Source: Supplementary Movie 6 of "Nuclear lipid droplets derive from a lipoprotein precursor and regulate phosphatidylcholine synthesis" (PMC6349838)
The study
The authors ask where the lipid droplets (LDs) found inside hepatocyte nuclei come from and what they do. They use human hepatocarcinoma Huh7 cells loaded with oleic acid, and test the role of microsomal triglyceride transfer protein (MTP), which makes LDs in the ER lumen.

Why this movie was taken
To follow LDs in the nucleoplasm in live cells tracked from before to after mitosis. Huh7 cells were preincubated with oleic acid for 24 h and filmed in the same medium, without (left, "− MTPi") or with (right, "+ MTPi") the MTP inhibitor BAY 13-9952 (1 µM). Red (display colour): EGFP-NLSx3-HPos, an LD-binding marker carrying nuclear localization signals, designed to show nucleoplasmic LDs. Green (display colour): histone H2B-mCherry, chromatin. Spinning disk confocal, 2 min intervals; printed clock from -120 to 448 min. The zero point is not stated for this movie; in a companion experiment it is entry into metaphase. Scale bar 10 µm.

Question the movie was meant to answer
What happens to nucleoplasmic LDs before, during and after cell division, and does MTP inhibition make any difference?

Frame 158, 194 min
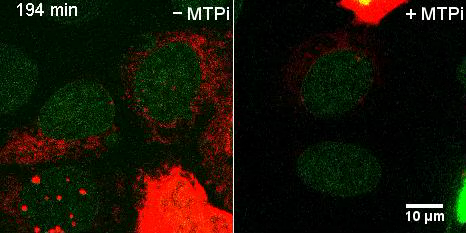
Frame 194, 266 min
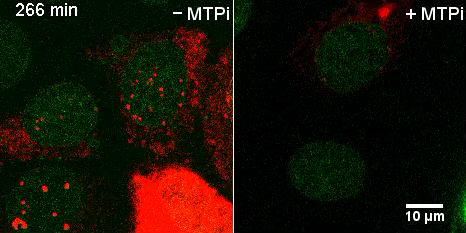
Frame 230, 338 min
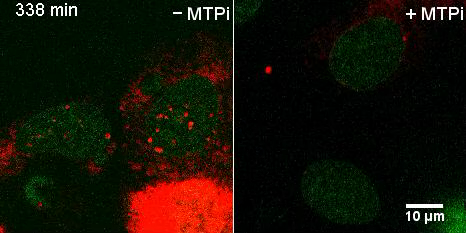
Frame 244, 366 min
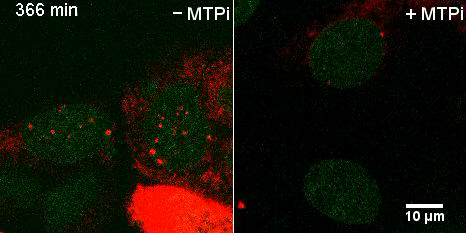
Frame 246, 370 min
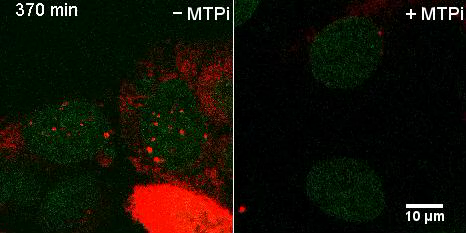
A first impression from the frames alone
The largest late droplets trace back to small foci at the nuclear edge, suggesting growth at a fixed edge site. The bright single droplet and touching pair that dominate this edge at 448 min can be followed back, frame set by frame set, to small spots in the same arrangement at about 220 min. Faint rim foci lie on the same side at 154-172 min, though continuity that early is uncertain. The edge spots become larger and brighter than most interior spots. The notes track the pair but not its origin or its apparent growth advantage. This suggests that particular envelope sites seed droplets and keep feeding those still touching the membrane, while interior droplets are cut off from supply. Focus and marker recruitment could mimic growth.

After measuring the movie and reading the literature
Bright edge droplets grow from early edge specks
In one daughter nucleus, two of the three brightest late fat-droplet spots at one edge trace back to the first specks seen there, but only three of seven tracked edge spots clearly brightened while all nine measurable inner spots also did, so sitting at the edge alone does not explain it.

The deciding tests, lipid volume in z-stacks against a lamin marker, cannot be run on this single-plane movie of a marker protein. What follows concerns brightness in one nucleus.

After mitosis the daughter nuclei hold almost no nucleoplasmic droplets and regain them over hours. The reader saw that the largest late droplets on one edge come from small edge foci, and proposed special envelope sites that keep feeding them.

The lineage holds for two of three. The single edge droplet is tracked from frame 136 and one pair member from 134, both to 265 and within about 1 um of the H2B edge. Secure continuity thus reaches about 150 min. The other pair member is secure only from frame 181. After 265 identity rests on the arrangement seen by eye.

The growth claim is mixed. In favour, the edge trio has the three steepest slopes of 17 tracks, and only one of nine measurable interior tracks matches its late/early gain. Against, three of seven rim tracks are flat or falling and one is mixed; brightness gain is unrelated to distance from the edge (rho 0.02); rim and interior are alike at matched time since detection; and a focus 7 um deep then equals the trio. All nine interior tracks brightened, so they are not cut off from growth. Early foci tend to end brighter, but the correlation falls from -0.83 to about -0.55 when the third droplet is dated properly, and part of it is detection bias.

Comparisons inside the movie also divide. The sister has an early rim focus that is usually its brightest until about frame 270, then loses rank. In the mother the brightest droplet is at the rim in only 5 of 30 frames. In the one measured MTPi daughter, rim foci stay dim. Movies 4 and 5 crowd the rim with cytoplasmic droplets and cannot test it.

Focus is a real concern: edge foci fluctuate with each other more than with the interior, two edge foci jump together near frames 171-179, and late peaks saturate. The sustained rise makes focus alone less likely, but the size of the gain is uncertain.

The source paper plots only droplet number here. It already reports in-place growth of lumenal and nucleoplasmic droplets and their coalescence. What remains is modest: one edge patch bore early droplets that became the brightest. A special feeding site is possible, about one in four, but a general edge advantage is not supported.

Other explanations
1. A particular envelope site that seeds and feeds a few droplets. About 25%. For: the two earliest foci and the three steepest slopes are neighbours on one edge; with 7 of 17 tracks at the rim, three steepest all at the rim is about 5% by chance (inference, chosen after seeing the data); flat rim tracks elsewhere do not refute a single special site; the sister has an early bright rim focus. Against: no general distance effect; interior droplets are not cut off (9 of 9 gained); matched-time rim and interior are alike; mother nucleus brightest inside; MTPi rim foci stay dim.
2. Focus drift or marker recruitment as the main cause. About 20%. For: tracks 1 and 3 jump together near frames 171-179; correlated residuals; HPos is a protein marker; saturation. Against: the rise is sustained over 100+ frames and interior foci rise too. No z data.
3. Edge droplets are cytoplasmic. About 5%. Against: centres 0.3-1.5 um inside the H2B edge, H2B falling only beyond them; the marker is reported as nucleoplasm-specific. Not excluded for track 7 before 181, or for an invagination.
4. Coalescence alone. About 5%. The pair touches, and the source shows coalescence by EM; but the single brightens without a tracked merger.

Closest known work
Nearest: PMC6349838 (opened; source). Same movie and cells; in-situ growth, coalescence, regeneration after mitosis. Left as new: per-droplet tracking in one nucleus, two edge foci followed from about 150 min, and no rim-wide growth advantage.
PMC11077042 (opened, passages): Caco2; nascent nLDs near the envelope expand with oleate; in differentiated cells small ones lie often at the envelope and larger ones near interior NR structures. The passages read describe fixed, immunostained cells and no post-mitotic tracking.
PMC7266991 (opened, passages): U2OS; an nLD close to the INM with a PML cap; INM origin. No lineage in the passages read.
PMC8846306 (opened, passages; review): emergence at PML-rich INM and in-situ TAG synthesis.
PMC6371920 (abstract only): yeast INM-derived nLDs with seipin-dependent bridges.
PMC4700481, the 2016 PML-II paper, and PMC7737703, an id guessed for the 2021 seipin paper, were not in the collection.

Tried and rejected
First outline cut off the lower nucleus and was replaced. Pooled rim and interior intensity per time bin mixes haze with foci; single tracks were used. At first detection rim foci were brighter (1,441 versus 1,038; distance rho -0.43, p=0.09), a weak result for the edge. My first draft said interior foci gained by a similar factor and that early detection was the better predictor; my own numbers show 1 of 9 interior tracks matches the trio, and the age correlation was inflated by track 7, so both claims were withdrawn. Sister foci were not individually linked. Blank frames 245, 252, 268, 270, 273 excluded. Movies 4 and 5 were judged by eye.

